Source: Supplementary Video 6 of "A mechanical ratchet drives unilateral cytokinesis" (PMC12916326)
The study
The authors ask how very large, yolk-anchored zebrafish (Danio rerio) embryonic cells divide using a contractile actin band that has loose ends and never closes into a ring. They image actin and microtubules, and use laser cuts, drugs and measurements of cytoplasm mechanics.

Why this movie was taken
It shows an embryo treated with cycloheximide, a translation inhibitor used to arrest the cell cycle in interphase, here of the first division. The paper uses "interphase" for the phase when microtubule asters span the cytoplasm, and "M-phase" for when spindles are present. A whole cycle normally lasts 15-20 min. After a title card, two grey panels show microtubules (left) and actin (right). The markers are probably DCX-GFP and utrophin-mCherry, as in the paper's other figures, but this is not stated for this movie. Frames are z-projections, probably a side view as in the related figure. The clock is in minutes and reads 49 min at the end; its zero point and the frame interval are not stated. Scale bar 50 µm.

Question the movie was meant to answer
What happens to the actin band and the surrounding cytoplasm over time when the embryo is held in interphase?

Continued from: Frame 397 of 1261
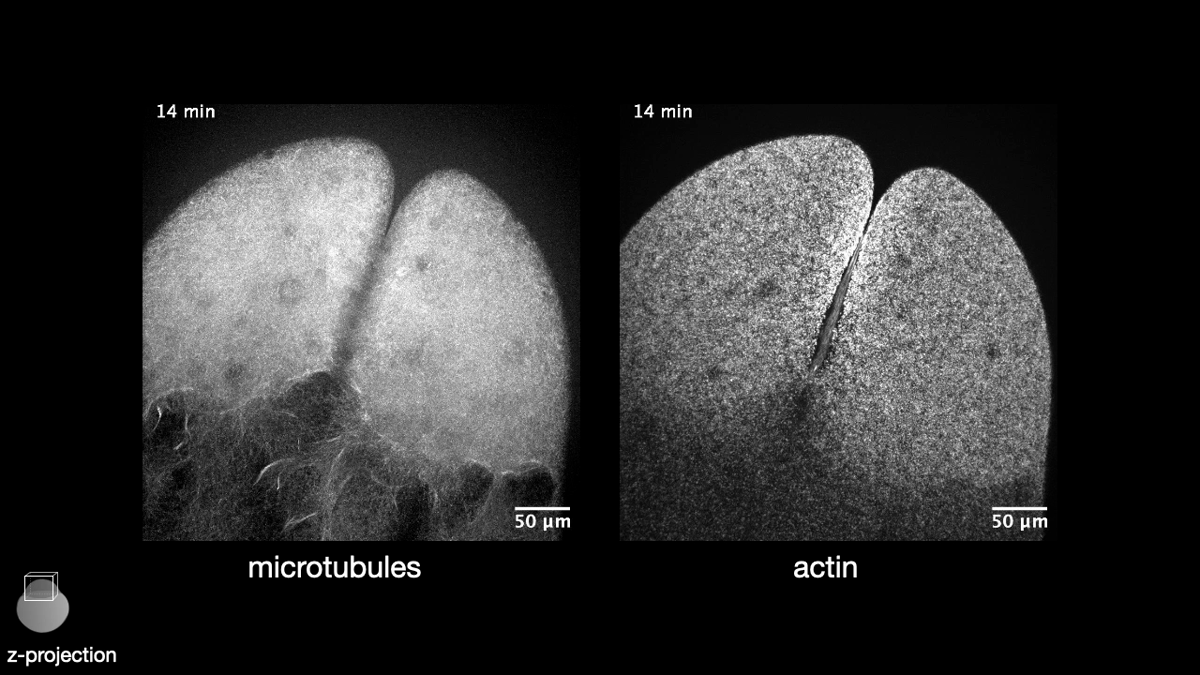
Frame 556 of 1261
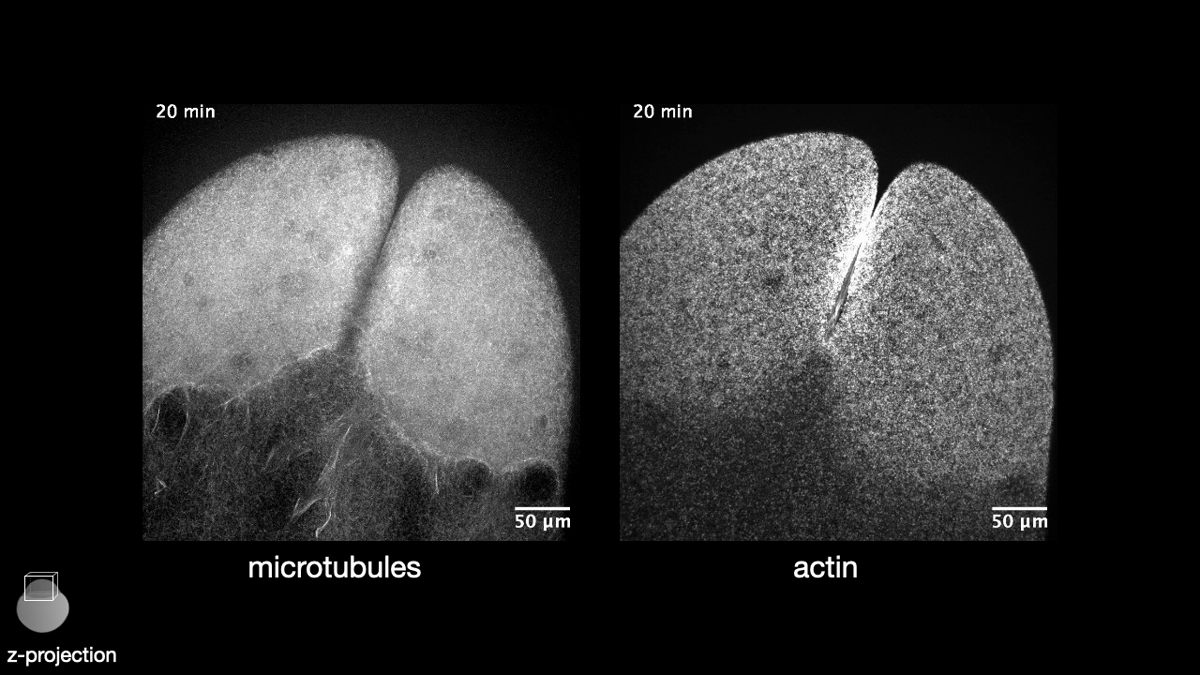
The embryo keeps shortening its band while its microtubules stay in an interphase-like state. The band's yolkward end climbs about 30 µm between 14 and 20 min, and actin speckles within the strand still slide toward the animal pole, faster toward the loose end. The dense cytoplasm's lower boundary rises with it by about 20 µm. That shared movement strengthens the idea that the end is coupled to its surroundings, although yolk and cytoplasm sorting apart could still contribute.

Near the surface, actin steadily concentrates along the facing furrow walls, rising to about twice the level of distant cytoplasm, and the band disappears from view beneath this growing bright zone. Actin at the closing walls probably reflects cortical assembly or new cell-cell contact. The open notch becomes about 15 µm shallower as the walls close over it, so a shortening band is not producing further ingression at the surface.

The microtubule network remains dense and no spindle appears at 20 min, about one full normal cycle after the clock began, making effective arrest more likely.

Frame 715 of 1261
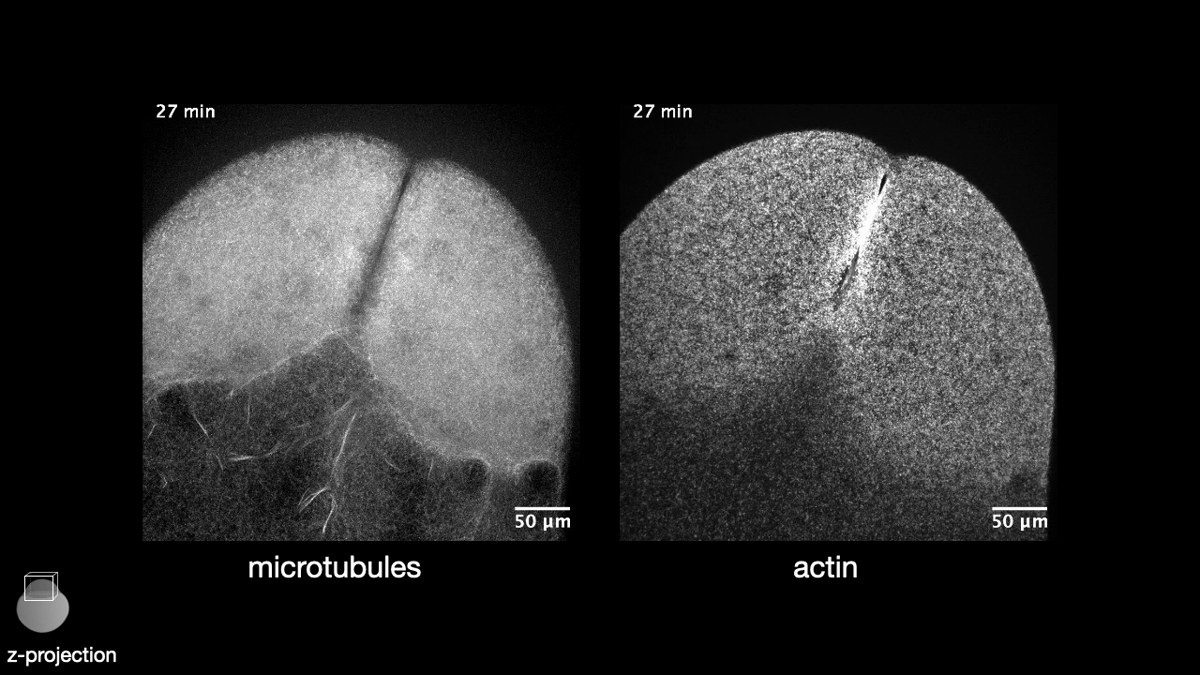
The embryo is now pressing its two halves together from the furrow outward while it stays in an interphase-like state. The shoulders flatten against each other and the notch closes progressively toward the animal pole, leaving by 27 min only a small pocket just under the surface, with the bright actin of the facing walls reaching almost up to it. A microtubule-poor seam still separates the halves, so this looks more like wall contact, probably cadherin adhesion with relaxed cortical tension, than furrow regression. In other cleaving embryos, blastomeres often flatten like this in interphase and round up for mitosis.

Deeper down, the band keeps shortening: the lower end of its strand and of the actin-poor strip around it climbs about 30 µm, while the peak of dense cytoplasm rises only about 10 µm. The band's end is therefore beginning to move independently of the yolk-side boundary. The strand frays into two or three thin fibres, so the band may be coming apart as it contracts, though closing walls hide its upper part.

Dense microtubules without a spindle at 27 min, past a normal cycle, strongly support the arrest.

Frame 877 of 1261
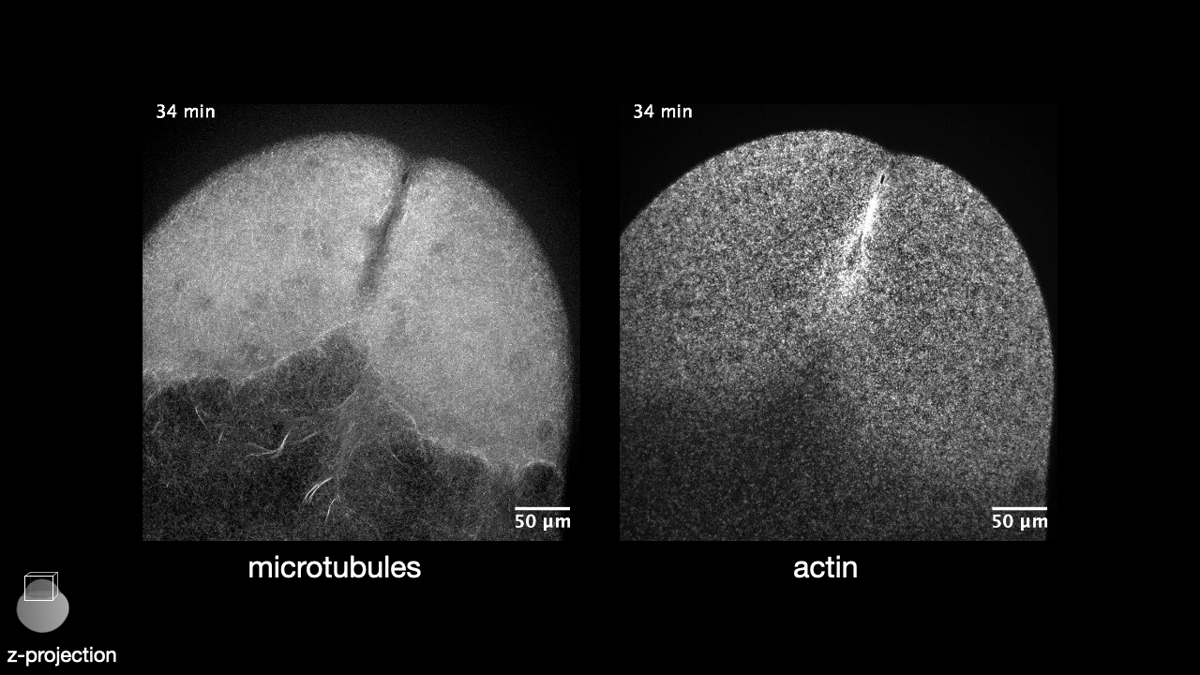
The arrested embryo now loses the deepest part of its band, as the actin-poor strip holding the last visible strand withdraws from the yolk side toward the animal pole. Its lower end climbs about 35-40 µm between 27 and 31 min while the strip shortens and rounds up, and by 34 min only a dim remnant is left inside a diffuse actin cloud. The microtubule-poor seam also shortens from below by roughly 30 µm, as microtubules fill in the path beneath it. That suggests local regression or fusion of the two asters across the seam; in other arrested zebrafish embryos, with actin assembly blocked, asters do invade each other [PMC12979205]. Sealing walls could hide the strip, but would not so readily explain the shrinking seam.

Wall actin becomes narrower and slightly weaker even relative to distant cytoplasm, suggesting the band and its surrounding cortex are beginning to disperse. The upper seam and surface pocket persist, and the yolk-side peak barely moves, so it no longer tracks the retreating furrow base. With dense microtubules and no spindle at 34 min, roughly two normal cycles, the arrest is holding.

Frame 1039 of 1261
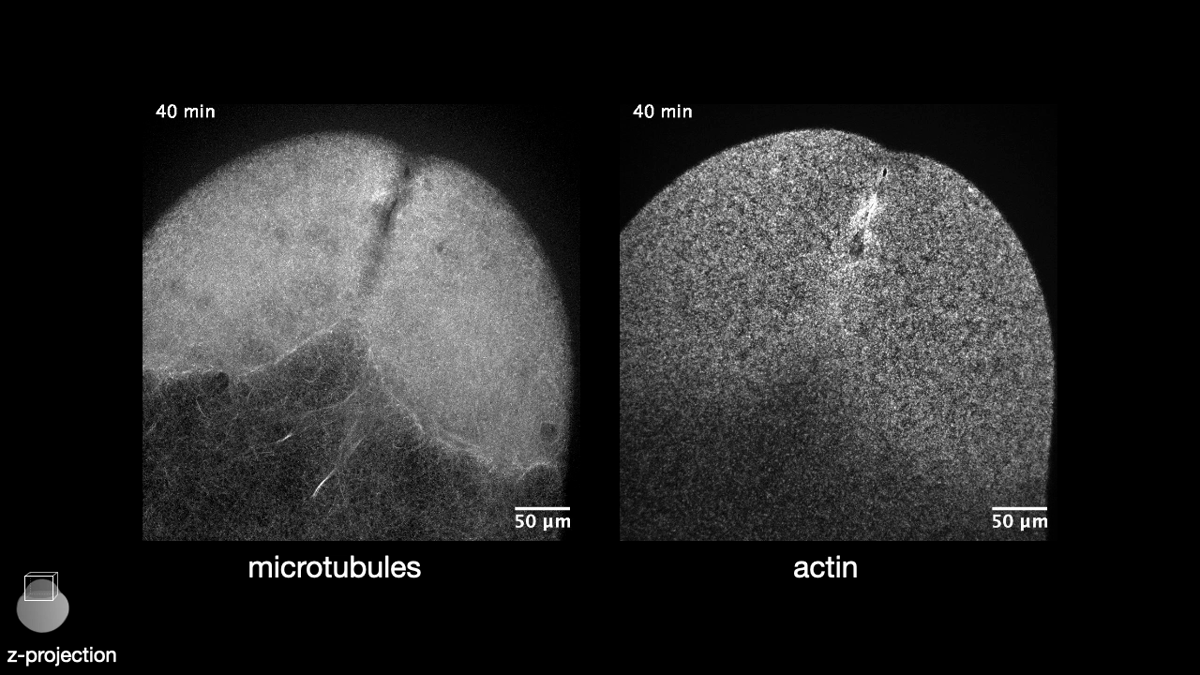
The arrested embryo keeps dismantling the actin around its furrow from the yolk side upward, while its microtubule network stays dense. Between 34 and 40 min the bright actin-lined stretch loses at least 30 µm from its base, leaving only a faint, diffuse actin trail toward the yolk. The uneven loss favours local disassembly or recoil of the furrow cortex over bleaching alone. The small actin-poor remnant of the strip stays in place and is clearest, as a rounded spot, at 40 min.

Microtubules hold the deepest part of the furrow path, where the two halves of the network now join without a gap above the yolk-side peak. The seam blurs at its lower end, which retreats about another 10 µm, but it still extends past the brightest actin. A compact microtubule focus also appears beside the upper furrow from about 34-35 min and drifts some 15-20 µm toward the surface; it could be an organizing centre or a clump of furrow-associated filaments.

The surface pocket barely moves, and the yolk-side boundary smooths while its peak persists. With no spindle visible at 40 min, the arrest still holds, and persistent interphase-like microtubules alone evidently don't preserve the furrow.

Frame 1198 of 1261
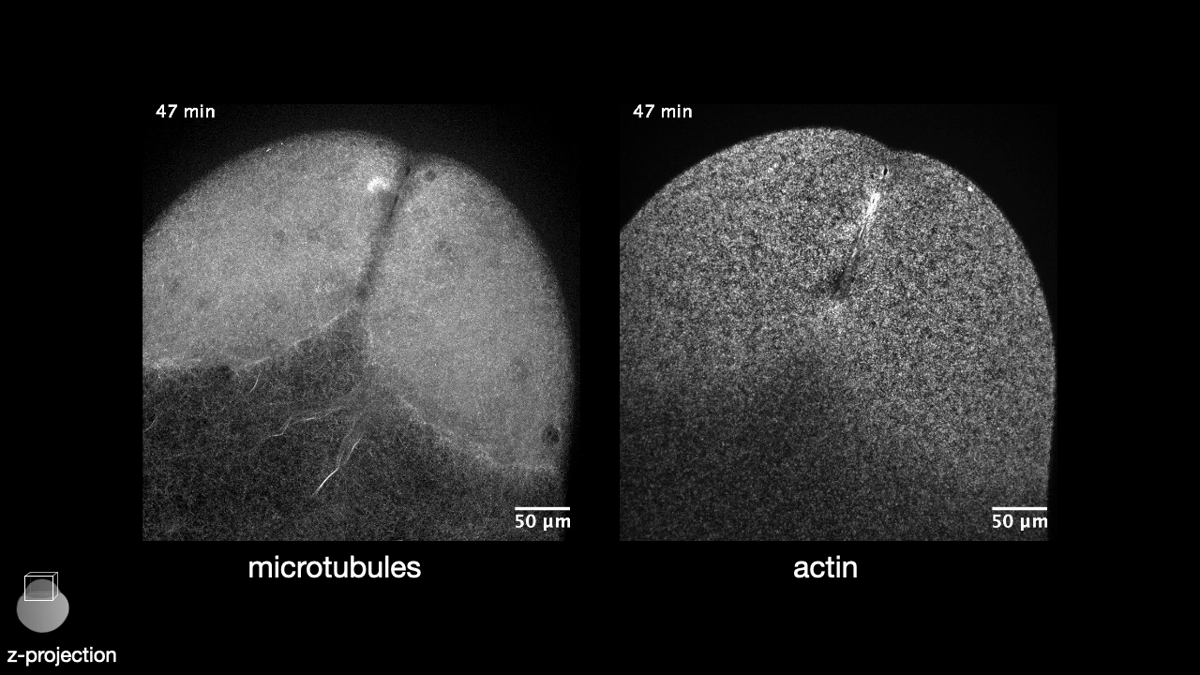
The arrested embryo re-forms a boundary deep along its old furrow path rather than continuing to lose it. The microtubule-poor seam re-extends first, from about 42 min, until it nearly meets the yolk-side peak, which rises about 10-15 µm. Actin then clears in the same place: the spot seen at 40 min fades, a new actin-poor patch appears deeper at about 44 min, and by 46-47 min it has joined the upper furrow as a narrow strip ending roughly 35 µm below the earlier spot. One or two thin actin fibres run within this strip.

The halves thus probably kept a hidden or weakly held boundary, and the lasting regression I inferred did not follow. Microtubule signal in the strip stays well above that in the surface pocket, so this looks more like renewed clearing of filaments than an opened cleft. The fine fibres might be a remnant or a weak reassembly of the band; they are too sparse to show renewed contraction, and a shift of tissue through the projected depth could also reveal them.

The compact microtubule focus beside the upper furrow grows brighter and drifts closer to the surface, but no spindle forms and the network stays dense, so the arrest appears to hold.

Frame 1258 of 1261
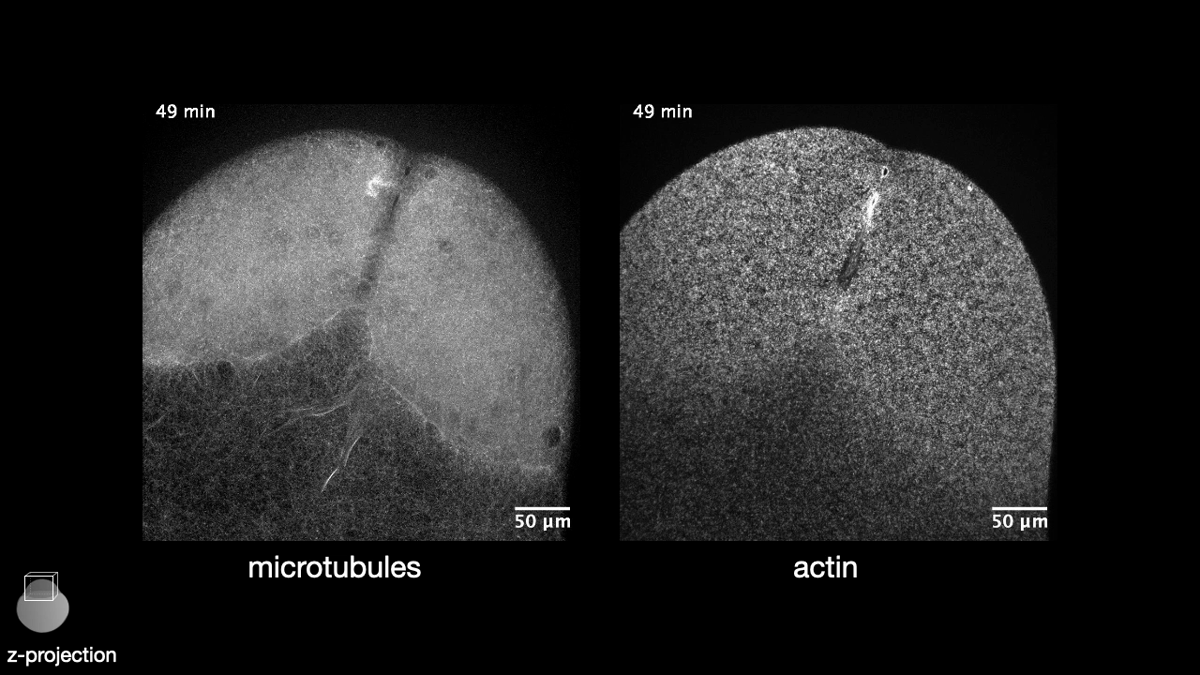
The arrested embryo stops extending the actin-poor strip along its old furrow path and instead broadens its lower part, while the tip slips about 10 µm back toward the animal pole between 47 and 49 min. A weak longitudinal strand remains inside the strip, but no dense band rebuilds, so the last interval's extension was probably not band-driven ingression. Local clearing of actin that then pulls back would fit better. Actin again favours the surface end: the thin fibres fade as the strip broadens, leaving a short bright stretch beneath the surface pocket and a diffuse patch below the tip, with no continuous bright band linking the two.

The microtubule-poor seam and the yolk-side peak barely move, so the halves keep a boundary that the asters have not reclaimed. The compact focus beside the furrow persists without forming a spindle.

At 49 min, well over two normal cycles, the arrest still holds. Within this movie, long-lasting interphase-like microtubules accompany a band that lengthens, contracts and largely disappears, leaving an unstable, incomplete furrow. They do not by themselves preserve the band indefinitely, though this drug treatment alone cannot single out the missing M-phase as the cause.

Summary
A one-cell zebrafish embryo cleaves with an actin band whose ends stay loose above the yolk, so the band must hold against the surrounding cytoplasm. Here a thin band flanked by actin-poor strips was already present at 0 min, and dense interphase-like microtubules filled both halves. By 7 min its yolkward end had advanced about 120-150 µm along a microtubule-poor zone, and the surface notch had deepened by about 25 µm. Meanwhile actin within the band slid toward the animal pole, hardly at all near the notch and at 7-10 µm/min near the loose end, so the band was contracting as it grew. After 9 min its deepest part dimmed and the visible end drew back, by about 90 µm by 14 min and another 60 µm by 27 min. The dense cytoplasm's lower boundary rose into a peak beneath it. The notch closed again from about 14 min, and by 27 min the halves had pressed together, with actin concentrated along their facing walls. From 27 to 40 min the band's remnant, wall actin and the deepest part of the microtubule-poor seam were lost from the yolk side. The seam and an actin-poor strip re-formed there at 42-47 min with only fine fibres inside. At 49 min a short bright actin stretch remained, microtubules stayed dense, and no spindle had appeared.

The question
The movie answers this partly. In prolonged interphase the band lengthens and contracts with slight ingression (frames 73 to 289), then shortens (289 to 715) and largely disperses (877 to 1258), leaving the furrow incomplete. Cytoplasm near the band's end moves toward the animal pole at up to about 7 µm/min, while cytoplasm well to the side moves at 0-2 µm/min, so the contracting band probably displaces it (320 to 550). In a second arrested embryo of this study (Video 8) the band's end and the cytoplasm's lower boundary also draw up. An untreated embryo (Video 14) shows spindles at about 16 and 36 min and a much deeper furrow by 22 min; here neither occurs, which suits the idea that interphase cytoplasm resists ingression. Stiffness and tension were not measured here, closing walls hide the band's upper part, and cycloheximide could also deplete furrow proteins, so a missing M-phase cannot be singled out.

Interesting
1. Yolk and cytoplasm seem to keep separating during arrest: the ragged boundary at 7 min is smooth by 27 min. Other zebrafish work links this segregation to bulk actin dynamics, and some sorting may need no further cycling. The flow under the furrow could belong to this sorting or to band pulling. Moderately sure of the change, unsure of its cause. Track yolk granules in arrested embryos, with and without actin inhibitors, and after cutting the band.

2. The microtubule-poor seam closes from below at about 28-41 min and then re-forms, before actin clears along it again. Asters invade each other in other arrested zebrafish embryos, there with actin assembly blocked [PMC12979205]; here a remaining cortex or membrane might stop them. Fairly sure of the order, unsure of the cause. Add a membrane marker and ask whether the halves had fused.

3. A compact microtubule focus appears beside the upper furrow from about 34-35 min, brightens, and drifts roughly 30 µm toward the surface. It could be a centrosome-like organizing site continuing its own cycle, or an aggregate of furrow-associated filaments. Low confidence. Label centrin, γ-tubulin and DNA, and test regrowth after depolymerization.

